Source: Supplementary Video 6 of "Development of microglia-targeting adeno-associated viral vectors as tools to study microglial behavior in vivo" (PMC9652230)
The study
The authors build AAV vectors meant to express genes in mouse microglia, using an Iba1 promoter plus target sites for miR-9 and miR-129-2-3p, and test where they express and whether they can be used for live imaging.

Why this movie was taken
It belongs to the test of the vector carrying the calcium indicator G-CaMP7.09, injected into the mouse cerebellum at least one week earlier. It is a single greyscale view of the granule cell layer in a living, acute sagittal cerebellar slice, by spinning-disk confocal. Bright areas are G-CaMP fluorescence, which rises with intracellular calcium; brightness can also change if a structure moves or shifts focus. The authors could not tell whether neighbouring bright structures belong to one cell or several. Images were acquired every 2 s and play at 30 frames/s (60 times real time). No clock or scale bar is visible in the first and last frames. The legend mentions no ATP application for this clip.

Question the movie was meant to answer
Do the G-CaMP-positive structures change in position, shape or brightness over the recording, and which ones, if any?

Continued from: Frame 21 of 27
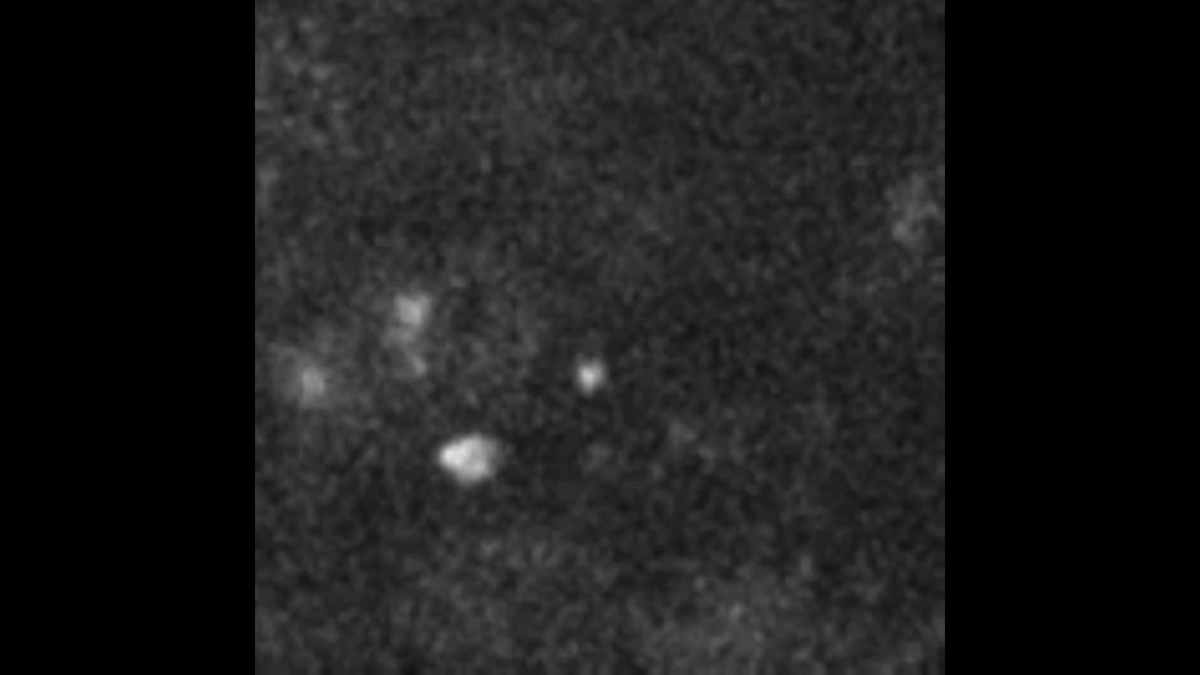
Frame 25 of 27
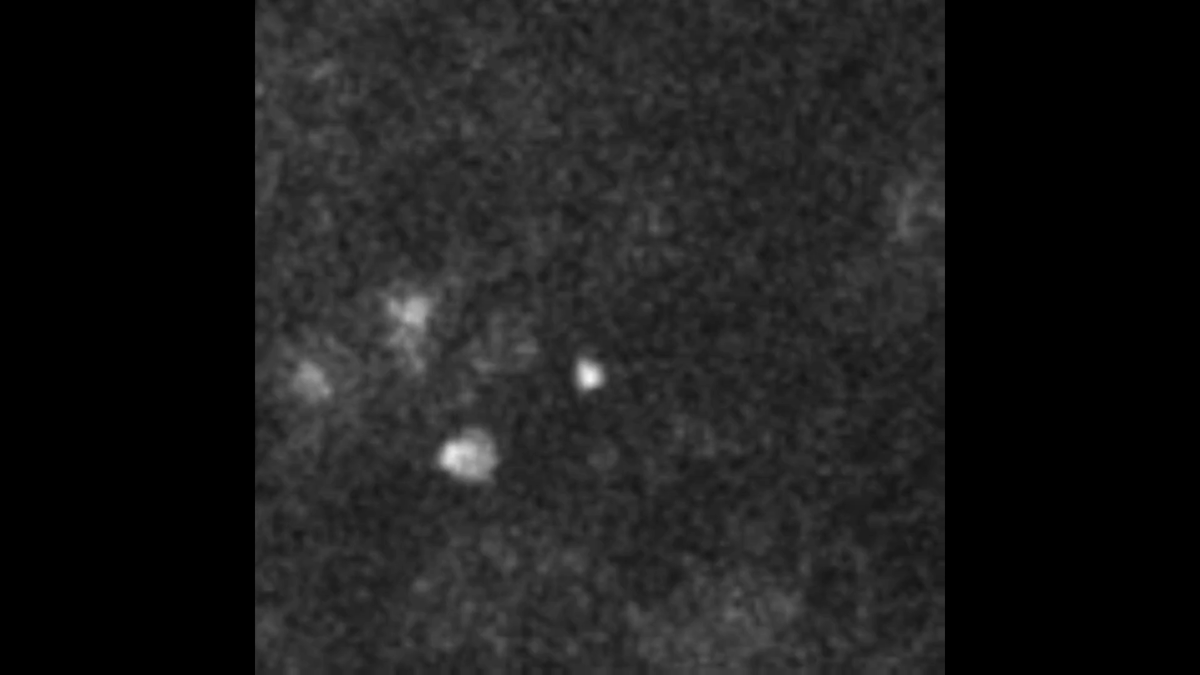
The slender process has settled into a short, stationary remnant, and its calcium probably rises again. It reaches a minimum at frame 22, then brightens over the next three steps, ending compact and clearly bright at frame 25 with about two thirds more signal. The core of the spot changes little in size meanwhile, so tighter packing of sensor explains little of this. The rise takes about 6 s, slower than the one-step flare at frame 19. The earlier strand does not reappear, so the process has probably stayed drawn in or end-on rather than merely having dim, low-calcium ends.

The compact body does not follow: it brightens slightly to frame 23 and then falls below its earlier level. The elongated structure regains about a tenth of its signal, so a small change in depth may contribute, but far less than the remnant's rise. The compact body keeps its position and brighter left core. Its left taper persists to frame 24. By frame 25 its outline is rounder, with a dimmer bulge at the upper right, either slight surface remodelling or a tilt in depth. The elongated structure's head broadens again at frame 22. The faint patch between it and the slender process has been dimly present from the start and is probably a steady structure outside the focal plane.

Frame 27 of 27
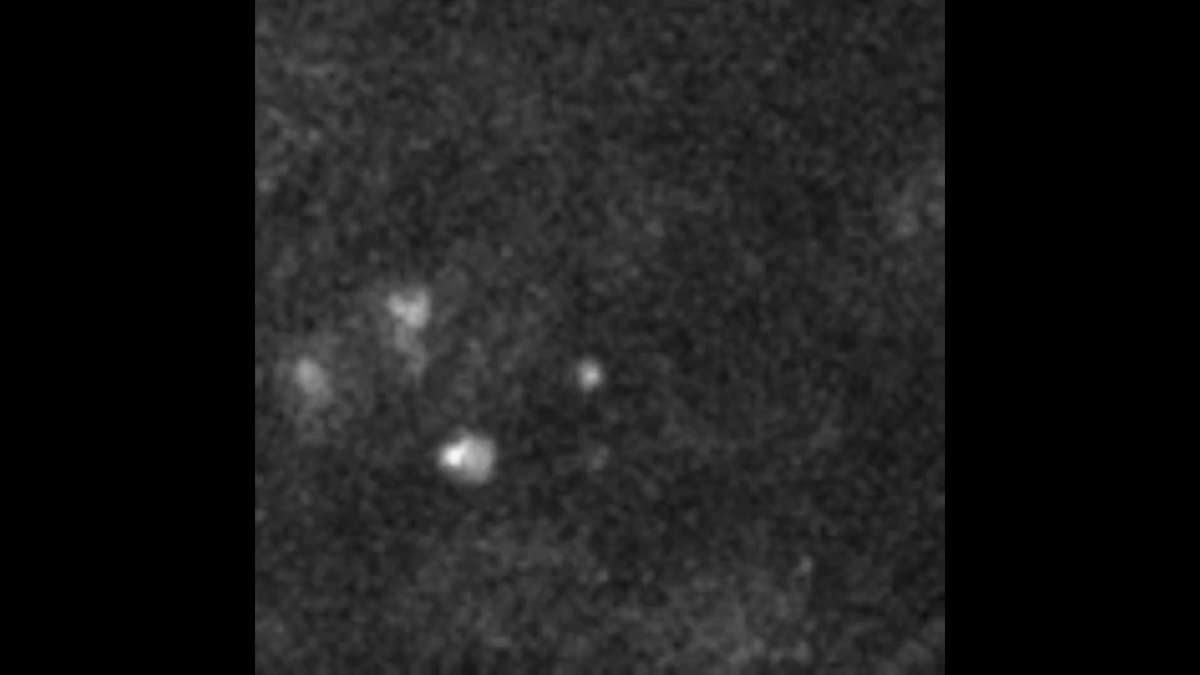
The slender process's last calcium rise is probably brief: its remnant loses about a third of its total signal by frame 26, partly by narrowing while its core stays fairly bright, and dims through its core by frame 27, without moving or regrowing into a strand. Calcium clearance fits, although a small movement out of the plane remains possible.

The compact body does not brighten to match. A small part of its left lobe stands out more by frame 27, but the rest dims, and the total signal reaches its lowest value of the recording. This is therefore better read as a body fading around a persistently bright left core than as a new local calcium rise. The elongated structure keeps its forked head, and the faint patch beside it looks more diffuse but holds its usual level.

Over the whole recording, the slender process changes most in shape, position and brightness. The body holds its place, fluctuates early, and ends about 40% dimmer than it began, while the elongated structure and its faint neighbour keep nearly constant signals. That contrast rules out field-wide bleaching as the cause and leaves falling calcium or a slow shift of the body in depth. Whether body and process belong to one cell remains unresolved.

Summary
Microglial cytosolic calcium rises when stores release it or channels admit it and falls as pumps clear it; processes also move while somata move much less. G-CaMP reports the calcium but also follows focus and sensor thickness. Times assume each frame is one 2-s acquisition.

A compact, rounded body, possibly a soma but not proven to be one, keeps its place throughout. Its signal falls by about a quarter by 4 s, rebounds by 10 s, drops at 14 s and partly recovers at 16 s. It then fades, ending about 40% below its starting level. Its left core is brighter in every frame. A slender structure, probably a process, emerges from the dark granule cell layer by 4 s, lengthens into a strand by 12 s, flares for one frame at 14 s and dims at 16 s. From 14 to 24 s it slides lengthwise by about a fifth of its length without shortening. It then loses its upper part and gathers into a spindle by 34 s. The shortened remnant doubles in brightness at 36 s, shrinks to a spot by 40 s, brightens gradually to 48 s and dims by 52 s. Two fainter neighbours keep their places and nearly constant signals, with minor changes in outline.

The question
The movie answers this partly. The G-CaMP-positive structures do change, and the slender process changes most, in position, shape and brightness: it is absent at frame 1, a bright strand at frame 8, shifted by frame 13, dim at frame 16, short and bright at frame 19, and a rounded spot at frame 27. Its slide past stationary neighbours is the clearest movement, in keeping with the legend's description of process motility. The compact body changes mainly in brightness, including a net decline, with small outline changes and no clear displacement. The steady neighbours exclude field-wide bleaching, lamp or focus changes as the main cause. A single plane cannot separate calcium from local movement in depth, nor show which structures share a cell.

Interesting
1. The process loses its strand within seconds, leaving a remnant near the strand's lower half. Damage-directed microglial processes in mouse cortex moved at about 1.6 µm per minute (PMC6513965), so this may be fast for whole-process retraction, but without a scale bar no speed can be given. Tilting, or a filopodium, is possible. Confidence: high for the shape change, low for the mechanism. Test: fast, scaled z-stacks with a calcium-insensitive red fluorophore.

2. The body's identity is open. It is rounded, isolated and always brighter on its left, which suggests fixed thickness or sensor distribution more than a calcium source. In another movie of this study, branched microglial structures brightened strongly to ATP while isolated round spots hardly responded. Two rebounds in under 20 s would also be frequent for a soma: hippocampal slices gave about 0.04 transients per minute per soma and 0.23 per process (PMC10791787). Confidence: high for the persistent bias, low for identity. Test: ratio G-CaMP to the red fluorophore, apply ATP, then stain for Iba1 and a nuclear marker.

3. The process and body change in opposite directions most clearly at frames 8 and 9; over the rest of the recording their steps show no consistent opposition. Separate calcium control in two compartments or two cells is possible, but so is a brief tilt. Confidence: low. Test: sparse labelling and volume reconstruction to establish connection, followed by local ATP or uncaged calcium at the process.

